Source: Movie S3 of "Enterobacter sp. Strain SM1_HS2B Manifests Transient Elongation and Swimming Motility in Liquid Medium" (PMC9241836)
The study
The authors grow HS2B, a hyperswarming derivative of the mouse-gut isolate SM1, in liquid LB broth at 37°C, repeatedly diluting it into fresh medium. They follow cell length and motility over hours by microscopy.

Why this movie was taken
It belongs to the observations of individual live cells, particularly long ones, in liquid. A small drop of culture was sealed between slide and coverslip and filmed on an inverted microscope. This is a single-panel phase-contrast view in greyscale, with no fluorescent marker; the bacteria are the rods and long filaments of varied length. The hour of growth is not stated for this file. The printed clock runs from 0.000 to 10.125 s over 76 frames, about 0.135 s apart; playback is stated to be real time. Scale bar 50 µm.

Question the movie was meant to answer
What do long HS2B cells do in liquid over several seconds, in position, direction, shape and integrity of the cell body?

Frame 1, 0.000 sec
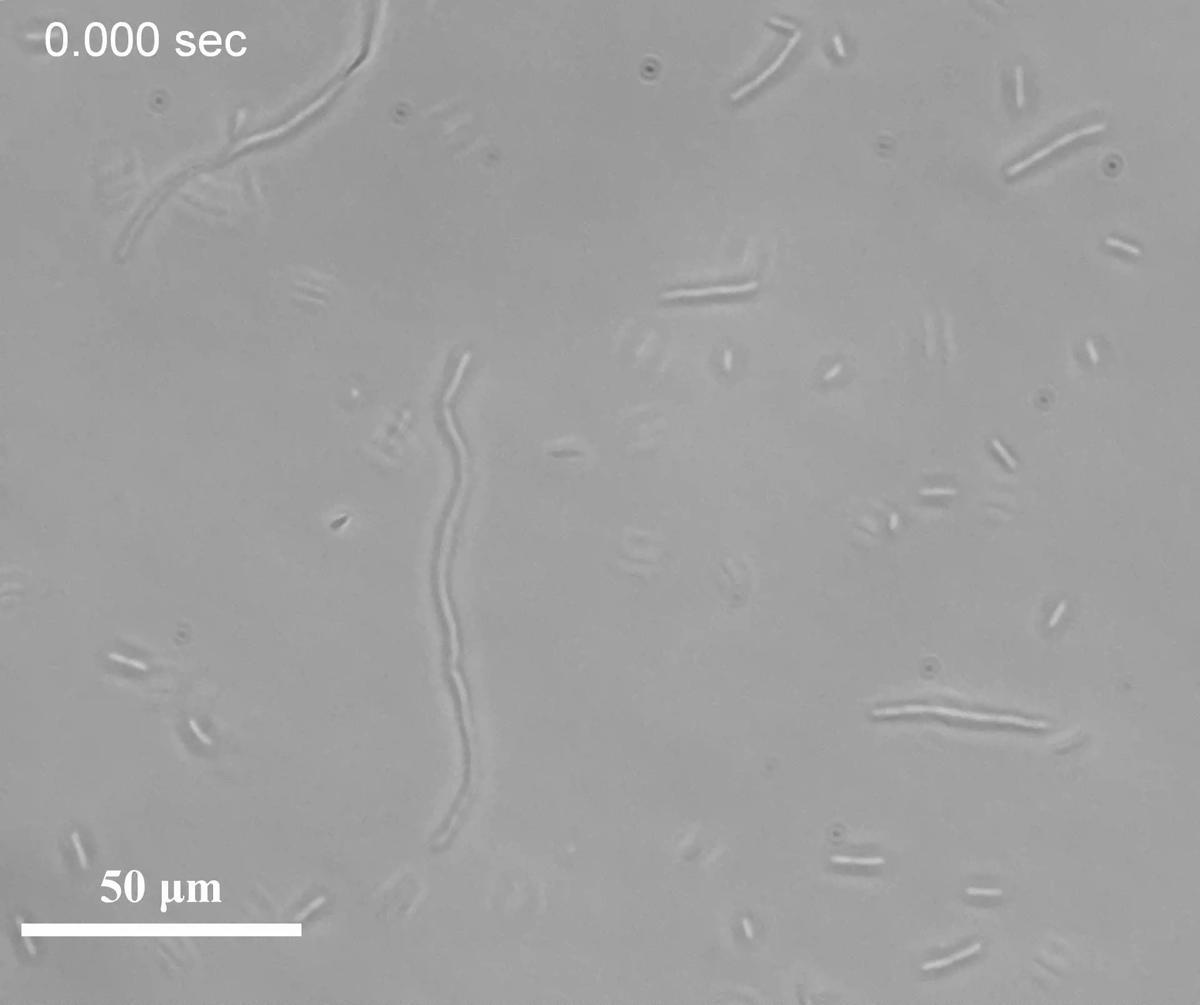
Enterobacter SM1_HS2B is a motile, rod-shaped gut bacterium, and this culture holds cells of very different lengths: short rods of roughly 3–6 µm, intermediate cells of about 15–30 µm, and two giants. One giant, in mid-field, runs about 90 µm; the other shows nearly 70 µm before leaving the field. In related enteric bacteria, such filaments form when cells keep elongating and replicating DNA while septation is held back, and flagella are added along the whole body. Each flagellum is a helix turned by a proton-driven motor; bundled together, they push the cell forward, and motor reversal loosens the bundle. Flagella are too thin to see here, so only movement can reveal their work.

The central filament is gently wavy, with a sharp bend about 10 µm from one end. A narrow dim notch lies at that bend, and another sits at a slight angle in the body about 58 µm from the same end. No open gap shows, but either notch could be a constriction, or merely a place where the body tilts. The bends could reflect a flexible wall under flagellar load or a shape fixed during growth; only change over time will tell. The other giant passes out of focus toward its free end, so it probably tilts through the liquid's depth, and a short rod lies against or over it.

One frame cannot show who is swimming. The next seconds test whether a body this long can propel, steer, bend and stay intact.

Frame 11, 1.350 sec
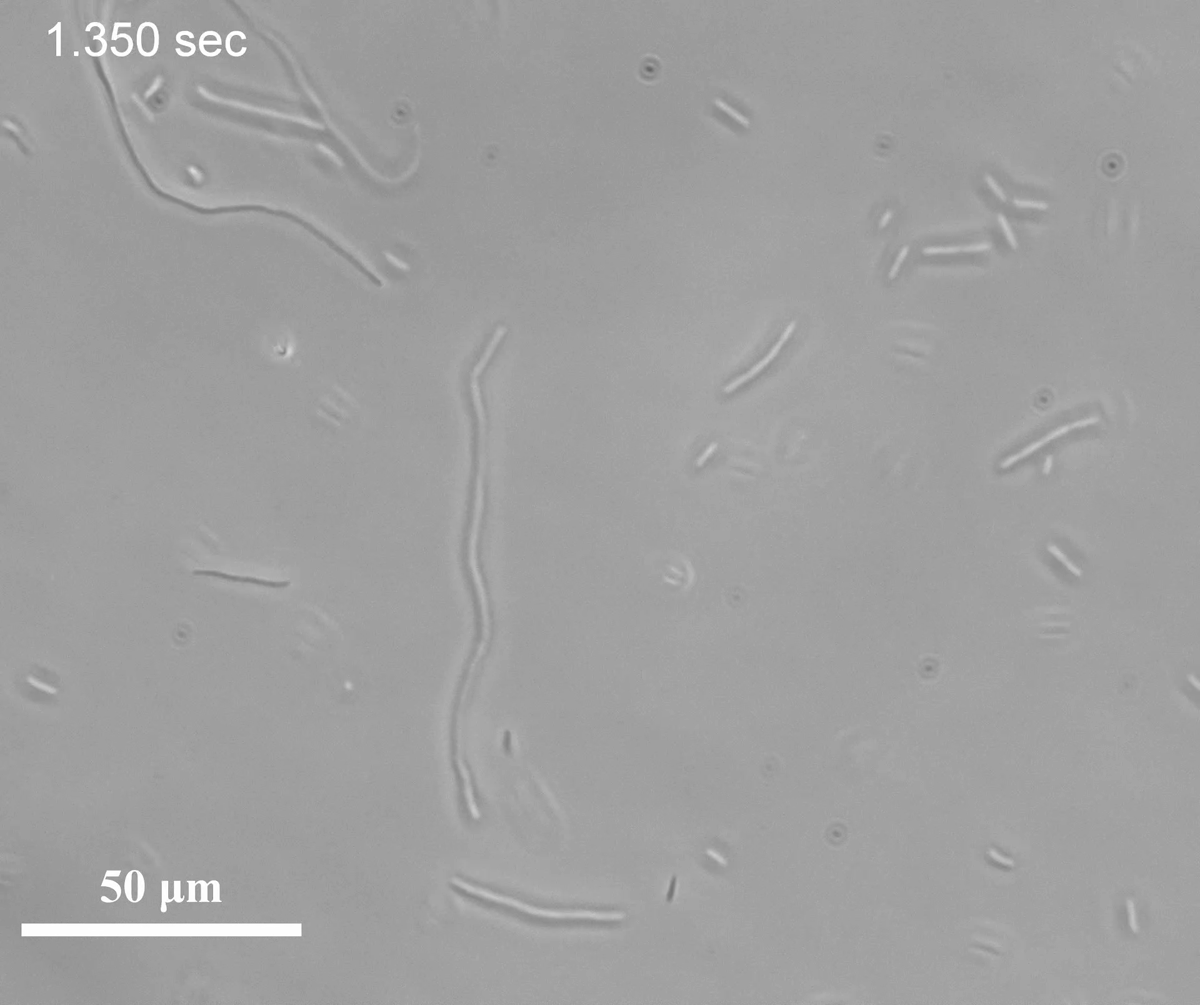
The central giant is probably swimming along its own axis, driven by flagella. Two mid-sized cells shift about 53 µm in identical steps without turning, as passive cells would when the stage or liquid moves. Measured against them, the giant advances about 57 µm, kinked end first, at roughly 42 µm/s. It holds its position in view perhaps because the stage follows it.

The kinked tip keeps switching sides, yet the front 58 µm or so changes outline as one fixed, bent shape would if it rolled steadily, by about a third of a turn per frame, or 2–3 turns per second (faster rolling could hide between frames). Torque balance requires such counter-rotation against turning flagella, and no flexing is needed here. The rear 32 µm, beyond the dim notch, also swings from side to side but does not keep step with the front. The notch is therefore probably a joint that lets two bodies roll separately, although no gap shows.

The 31-µm filament and a 17-µm cell also swim nearly along their axes, at about 60 µm/s after the shared drift is removed.

The other giant bends strongly: its free end swings across and its body folds into a broad curve without breaking. Uneven flagellar thrust or fluid drag could do this. A hooked filament entering beside it seems to drift passively.

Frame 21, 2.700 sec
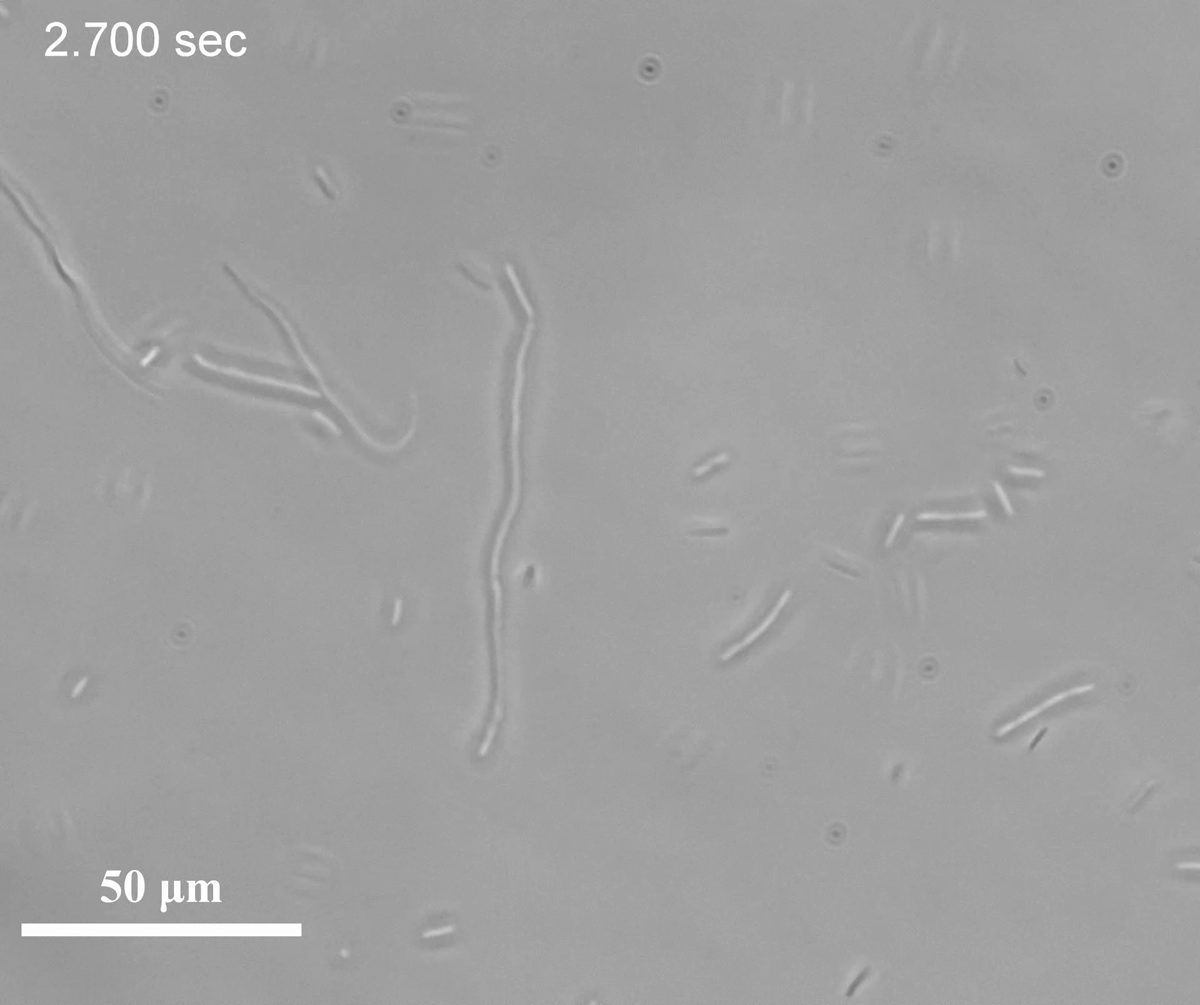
The central giant keeps swimming with its kinked end in front, which strengthens the case for flagellar thrust along the whole body. Drifting cells all shift about 48 µm together; measured against them, the giant gains nearly 60 µm, so its speed holds at roughly 44 µm/s with no reversal. Its front 58 µm still changes outline as one rigid bent body rolling in a single sense, a little over a third of a turn per frame, and at one moment the whole filament looks almost straight. The bowed rear 32 µm rolls as well, but its swings still do not follow the front's. A single stiff cell would turn as one piece, so this strengthens the case for a swivelling joint at the notch between two bodies.

The second giant also travels rather than just bending: its visible end retreats about 48 µm relative to the drifters, passing close to other cells, and its broad curve opens into gentle waves. Probably its hidden end leads and the trailing body is drawn along that path. It stays unbroken where visible.

The hooked filament keeps both its shape and its place beside the thick rod, confirming passive drift: length alone does not guarantee swimming.

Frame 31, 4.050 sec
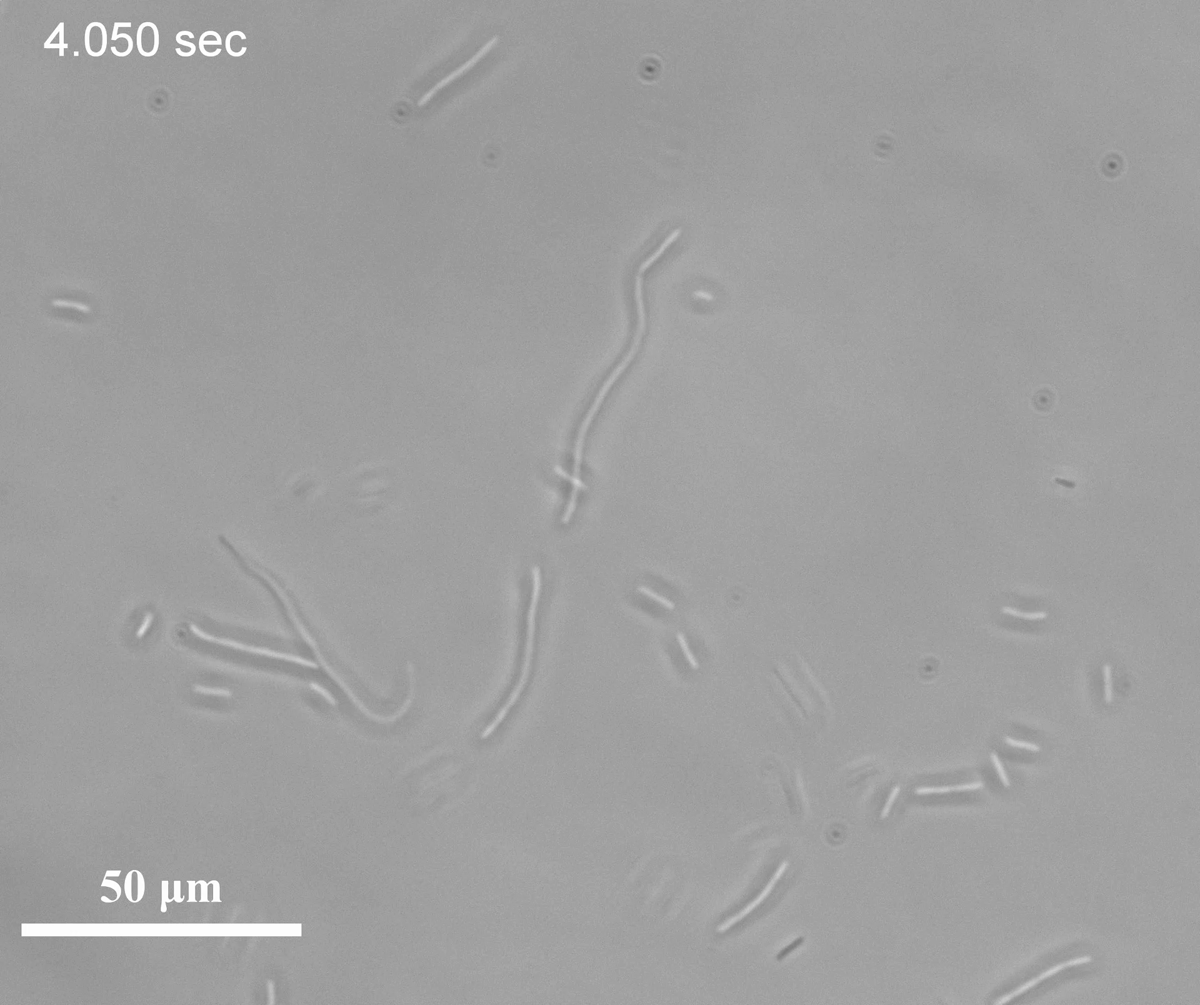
The central giant separates into two swimming cells, about 58 and 32 µm long, which together account for its original 90 µm or so. The parting happens exactly at the notch present since the start, roughly two-thirds of the way back from the leading tip. A sharp hinge opens there by 2.970 s and a gap shows by 3.105 s. The two ends stay close, shift sideways against each other and nearly touch again until about 3.5 s, then part by about 10 µm. Against the drifters, the leading cell advances at about 47 µm/s and the trailing one follows at about 38 µm/s, so both keep their propulsion and neither shows lysis.

This looks like the last step of an off-centre division. The septum was probably complete before filming, since the two bodies were already rolling independently; the remaining link was then pulled apart, perhaps by unequal thrust and the sideways swing of two bent bodies turning out of step. Two older sister cells still joined end to end would look the same; breakage of a continuous cell is unlikely.

The second giant swims out of view.

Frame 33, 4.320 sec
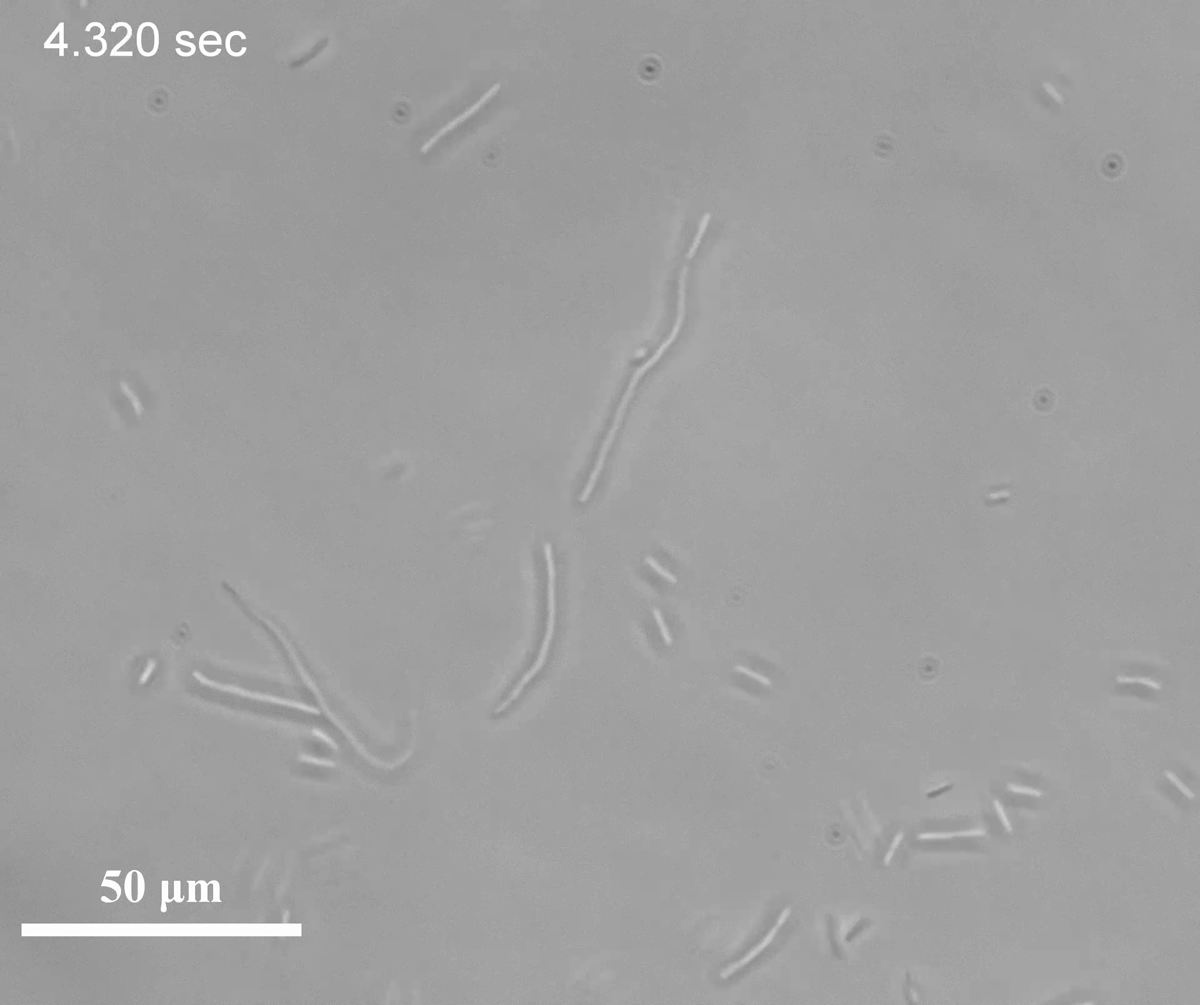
Both daughter cells keep swimming on their own flagella. Measured against the drifting cells, each advances about 12 µm along roughly the same path, near 45 µm/s. The trailing cell has therefore caught up with its partner's earlier pace, and the gap between them holds near 10 µm. With no visible link left, matched speed fits independent propulsion by two similarly flagellated bodies, although the leader's wake might help the follower slightly.

The 32-µm trailing cell bows to one side, then the other, then back in three successive frames, keeping its length. Such mirror images favour a stiff, curved body rolling about its axis to balance flagellar torque. Turning somewhat less than half a turn per frame, it would make about 3 turns per second, though this frame rate could hide faster rolling.

The leading cell's tip also switches sides, and a faint break appears near that kink, 9–10 µm from the tip. This is the second dim notch seen at the start. The tip's bend has followed the roll of the body behind it throughout, so the kink is stiff rather than hinged; whether a septum lies there remains open.

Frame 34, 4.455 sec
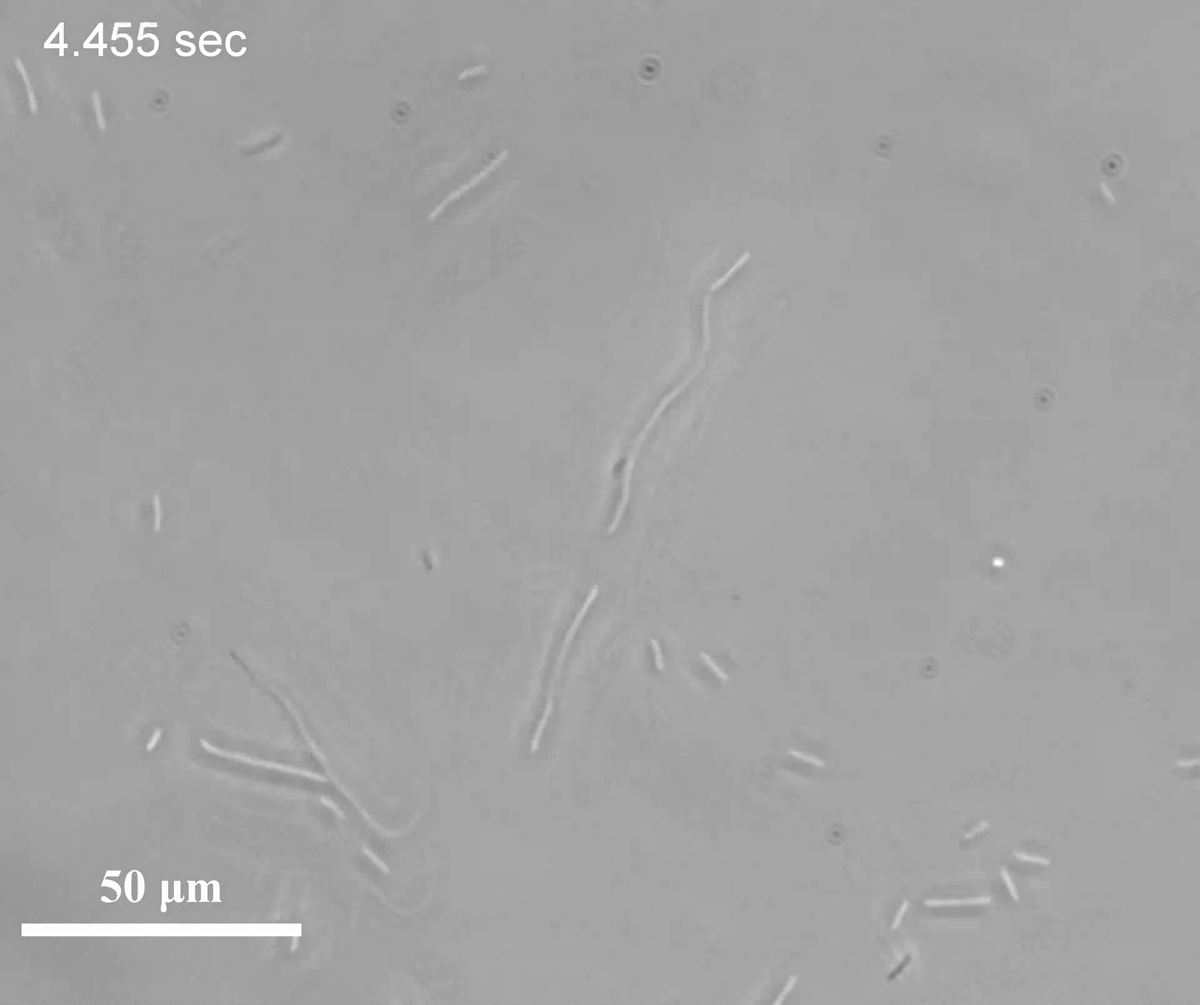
Both daughter cells keep swimming independently in the same direction. Against the drifting cells, each gains about 7–8 µm in 0.135 s, or roughly 55–60 µm/s. That is slightly above the earlier 45 µm/s, but over one frame the swinging ends could account for the difference. Their gap stays near 10 µm, so neither is slowed by the other.

The leading cell's 9-µm tip segment now points about 40° away from the body behind it, compared with about 20° before, with the dim notch still at the bend. The same change has come with every roll since the start, so it is the same fixed kink turned to a new view, not a flexing joint. A closed septum could still lie at the notch, but the segment travels with the body and no separation shows.

The trailing cell, bowed a moment ago, now appears nearly straight with a shallow S-curve. A curved body that is also slightly bent in a second plane would look like this when its roll turns the main bow edge-on, so no flexing is needed.

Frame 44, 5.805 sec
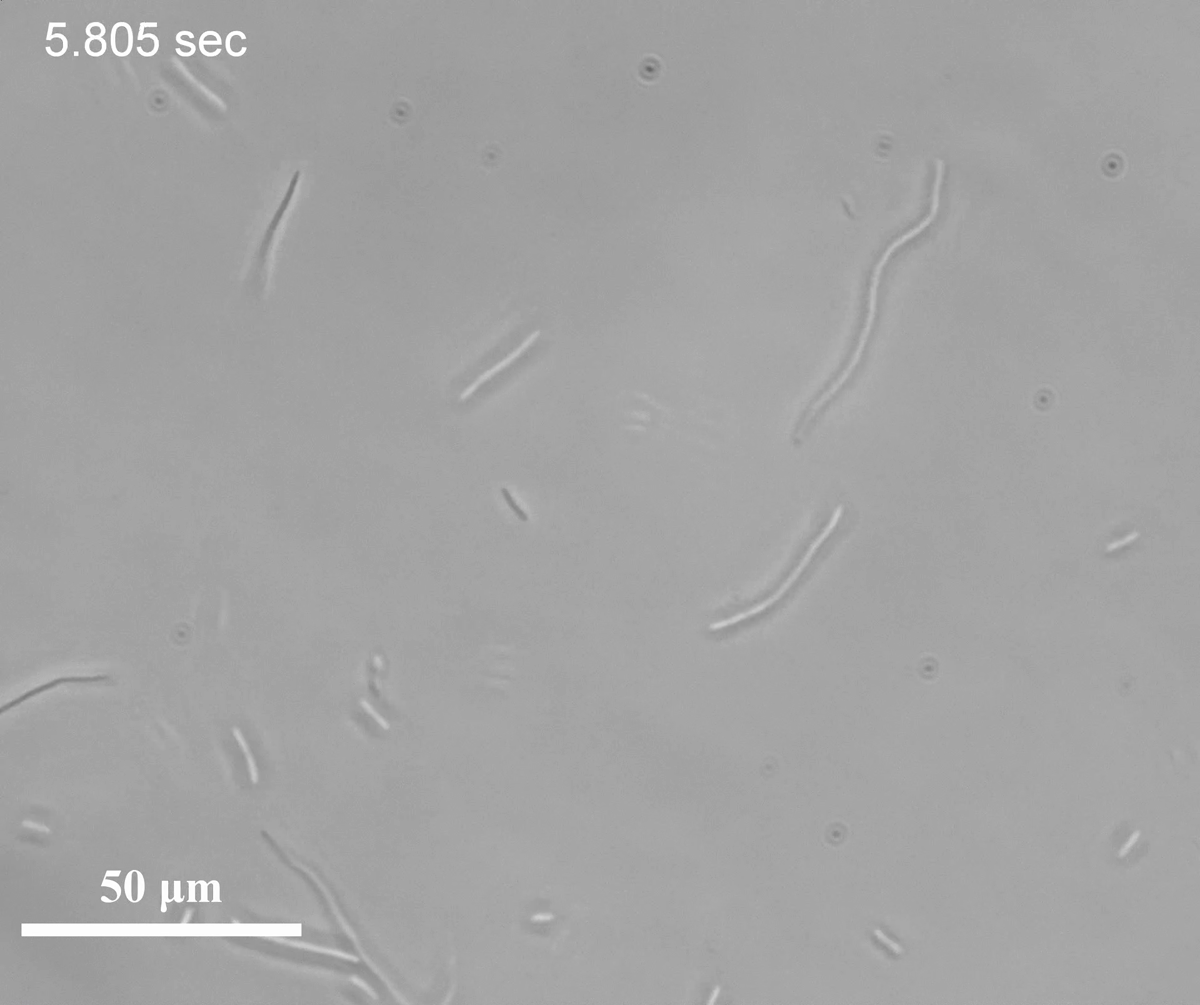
Both daughter cells keep swimming under their own power, but the trailing one is beginning to turn off its partner's path. Measured against the drifting cells, the leader gains about 56 µm and the follower about 60 µm, or 41 and 44 µm/s, so the 55–60 µm/s of the last note was probably end-swing rather than a burst. A roughly 23-µm filament swims almost the opposite way at a similar speed, ruling out a shared current as the cause.

The leader holds its heading, while the 32-µm follower rotates about 25°, mostly gradually; their gap narrows to about 7 µm, then widens to about 14 µm. Uneven thrust along the body could steer it this way. Its bow still alternates sides, consistent with rolling.

The leader's tip also keeps switching sides, always in step with the rest of its body, so the kink rolls as a rigid part of the cell. The dim notch at the kink fades in some views and returns in others; it could be the sharp bend itself tilting through focus or an unfinished septum. Neither cell fragments further.

